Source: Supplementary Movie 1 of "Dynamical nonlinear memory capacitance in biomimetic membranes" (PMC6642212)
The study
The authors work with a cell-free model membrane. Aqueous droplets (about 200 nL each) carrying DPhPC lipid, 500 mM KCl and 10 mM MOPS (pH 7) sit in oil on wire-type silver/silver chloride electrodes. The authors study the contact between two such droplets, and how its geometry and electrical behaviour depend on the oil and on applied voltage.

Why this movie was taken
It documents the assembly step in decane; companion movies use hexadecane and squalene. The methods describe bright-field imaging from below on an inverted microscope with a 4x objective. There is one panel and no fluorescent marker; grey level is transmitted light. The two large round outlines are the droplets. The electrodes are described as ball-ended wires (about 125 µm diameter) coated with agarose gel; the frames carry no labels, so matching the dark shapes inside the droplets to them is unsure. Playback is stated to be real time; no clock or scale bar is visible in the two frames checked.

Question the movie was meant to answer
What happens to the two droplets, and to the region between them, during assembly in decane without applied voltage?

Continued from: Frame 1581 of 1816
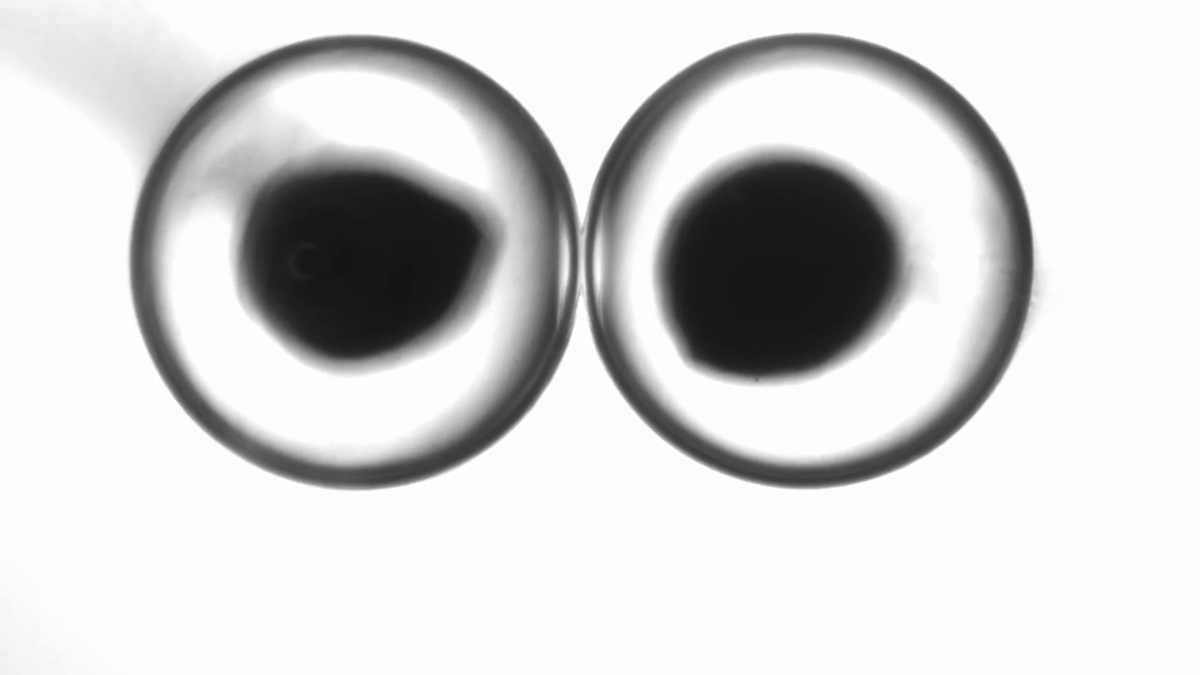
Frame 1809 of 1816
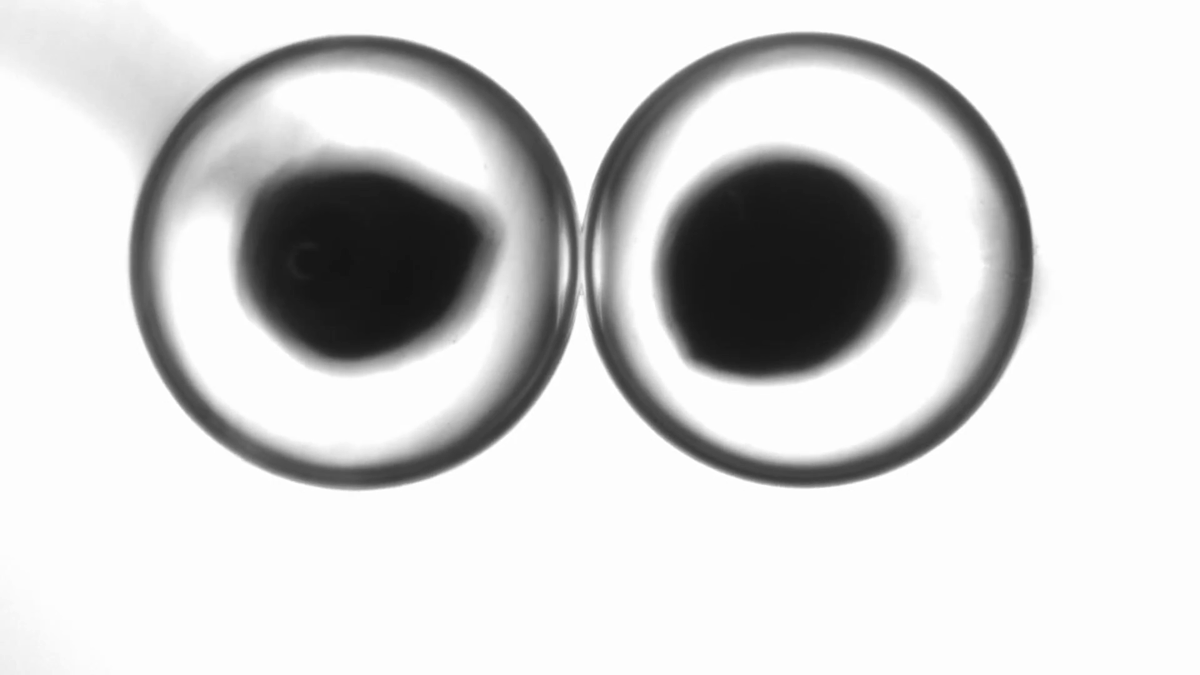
The joined pair is stable: the contact zone stays close to 100 µm wide on the same size assumption and keeps its darker grey, and both compartments remain intact, so the probable bilayer neither spreads further nor ruptures into fusion. This plateau suggests that its tension and those of the two monolayers are in balance without applied voltage.

The tapered electrode eases back by about 2 µm early in the interval, and the droplets follow it by less than half as much. They nevertheless stay nearly 2 µm closer than before assembly for the same electrode position, so the approach is kept by the contact and not by the electrodes. A contact 100 µm wide should remove only about 3–4 µm from each rounded side, which explains why the outlines still look round. Decane kept among the DPhPC tails probably makes adhesion too weak to reshape the pair more.

The small speck beside the rounder dark body disappears within the first half of the interval, probably hidden against that body; it says nothing about the contact itself.

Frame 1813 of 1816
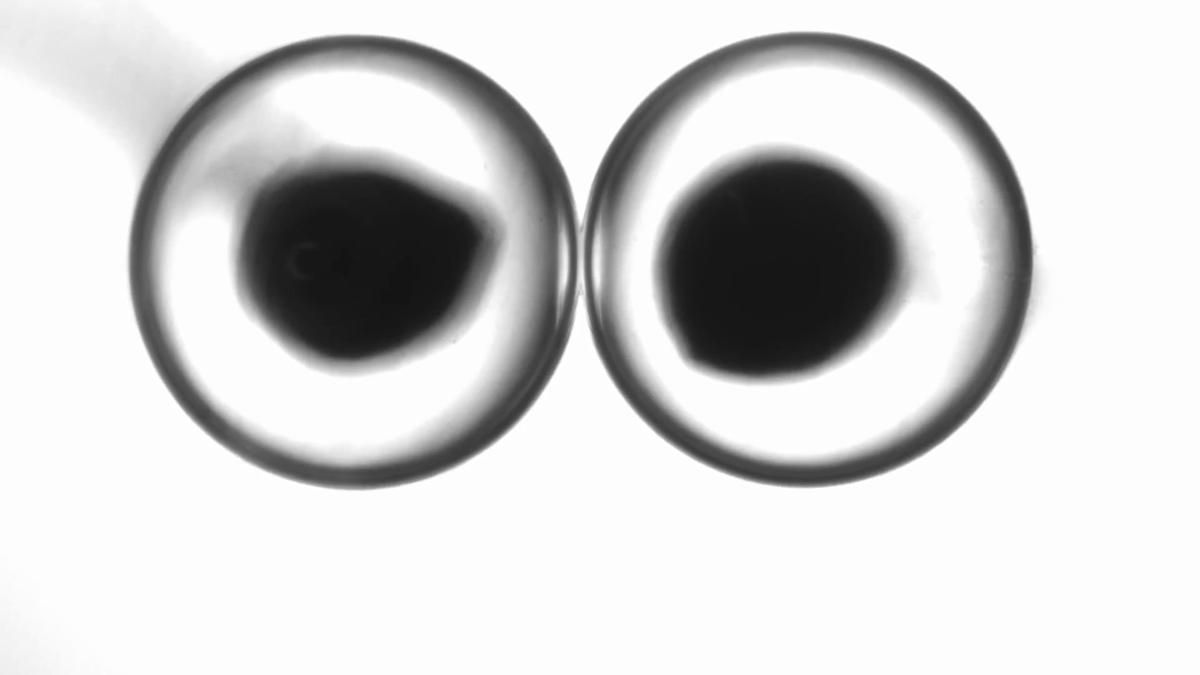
The system does not visibly change over these last four frames. Both aqueous compartments stay intact, outlines and dark bodies hold to within about a pixel, and the contact zone keeps its width of about 100 µm and its darker grey, so the junction ends the movie small but stable.

Without applied voltage, what this movie shows is an electrode-driven approach, a long rest with the droplets already touching, and then a spontaneous spreading of the contact to a fixed, narrow size. The authors' caption places the start of bilayer formation just before that spreading, so the contact is probably a bilayer, although light alone does not show its molecular thickness. Its small size fits decane left among the DPhPC tails, which weakens adhesion. Capacitance would confirm the identification, since it rises sharply when a nanometre-thick membrane replaces oil; voltage, which in similar systems lowers bilayer tension, should widen the contact.

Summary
Each aqueous droplet is a cell-free compartment whose DPhPC should coat the decane interface as a monolayer. In such systems, draining the oil between two monolayers lets their tails adhere into a bilayer.

By about frame 61, one electrode had carried its droplet forward in steps, from a gap of roughly 60 µm (assuming 200 nL spheres) into light contact: circles fitted to the free sides overlap by several micrometres, and the neighbour slid back on its electrode as they met. The pale strip that remains between the rims is mainly refracted light and does not measure the decane left. The pair then rested for more than a thousand frames, swaying together about every 35 frames, with no change in the contact. The authors' captions place decane between the monolayers around frame 401 and the start of bilayer formation at about 1285.

From about frame 1300 the middle of the contact darkens and the marks bounding it move apart, from roughly 60 µm to 75–80 µm by frame 1349 and nearly 100 µm by about 1430, where they stay to the end. The compartments never fuse.

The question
The movie largely answers the question. Electrode movement brings the droplets into contact (frames 1–61). They then stay separate, round and unfused, presumably across a draining decane film (61–1300). Within about fifteen frames of the authors' caption, a contact zone starts to spread without a matching electrode advance, slows, and settles at about 100 µm (1300–1430). With the electrodes back at their earlier separation, the droplets stay nearly 2 µm closer than before, as expected if the contact adheres. A small bilayer formed without applied voltage is the best reading. Its width implies an angle of only about 8° per side, so adhesion is weak. In the hexadecane companion movie the droplets draw together far more, which agrees with the authors' statement that the bilayer is smallest in decane. Bright-field cannot show molecular thickness, so the bilayer itself is inferred from the captions and the spreading.

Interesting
1. The droplets touch for more than 1,200 frames before the contact spreads. Slow film drainage or a rare first tail-to-tail contact could set this delay. The tapered electrode leaned in by about 3 µm just before the start, but a nearly equal squeeze soon after first contact did not trigger assembly. The wait is clear, its cause is not. Varying electrode pressure and lipid concentration while recording capacitance and interference fringes would separate them.

2. Water slides relative to its electrode: the neighbour's outline retreats while its dark body stays put (frames 53–61), both droplets sway around nearly still electrodes, and during the wait the spacing follows electrode separation by less than half. A loose hold could let weak adhesion adjust the final spacing. I am fairly sure of the slip. Varying the gel coating while measuring contact size would test its effect.

3. The contact grows by roughly 0.7 µm per frame at its fastest and slows to a plateau within about 130 frames. Oil escaping ahead of the edge, or the approach to tension balance, could set this pace. The time course is clear, its cause is uncertain. Comparing oils of different viscosity but similar adhesion would separate them.

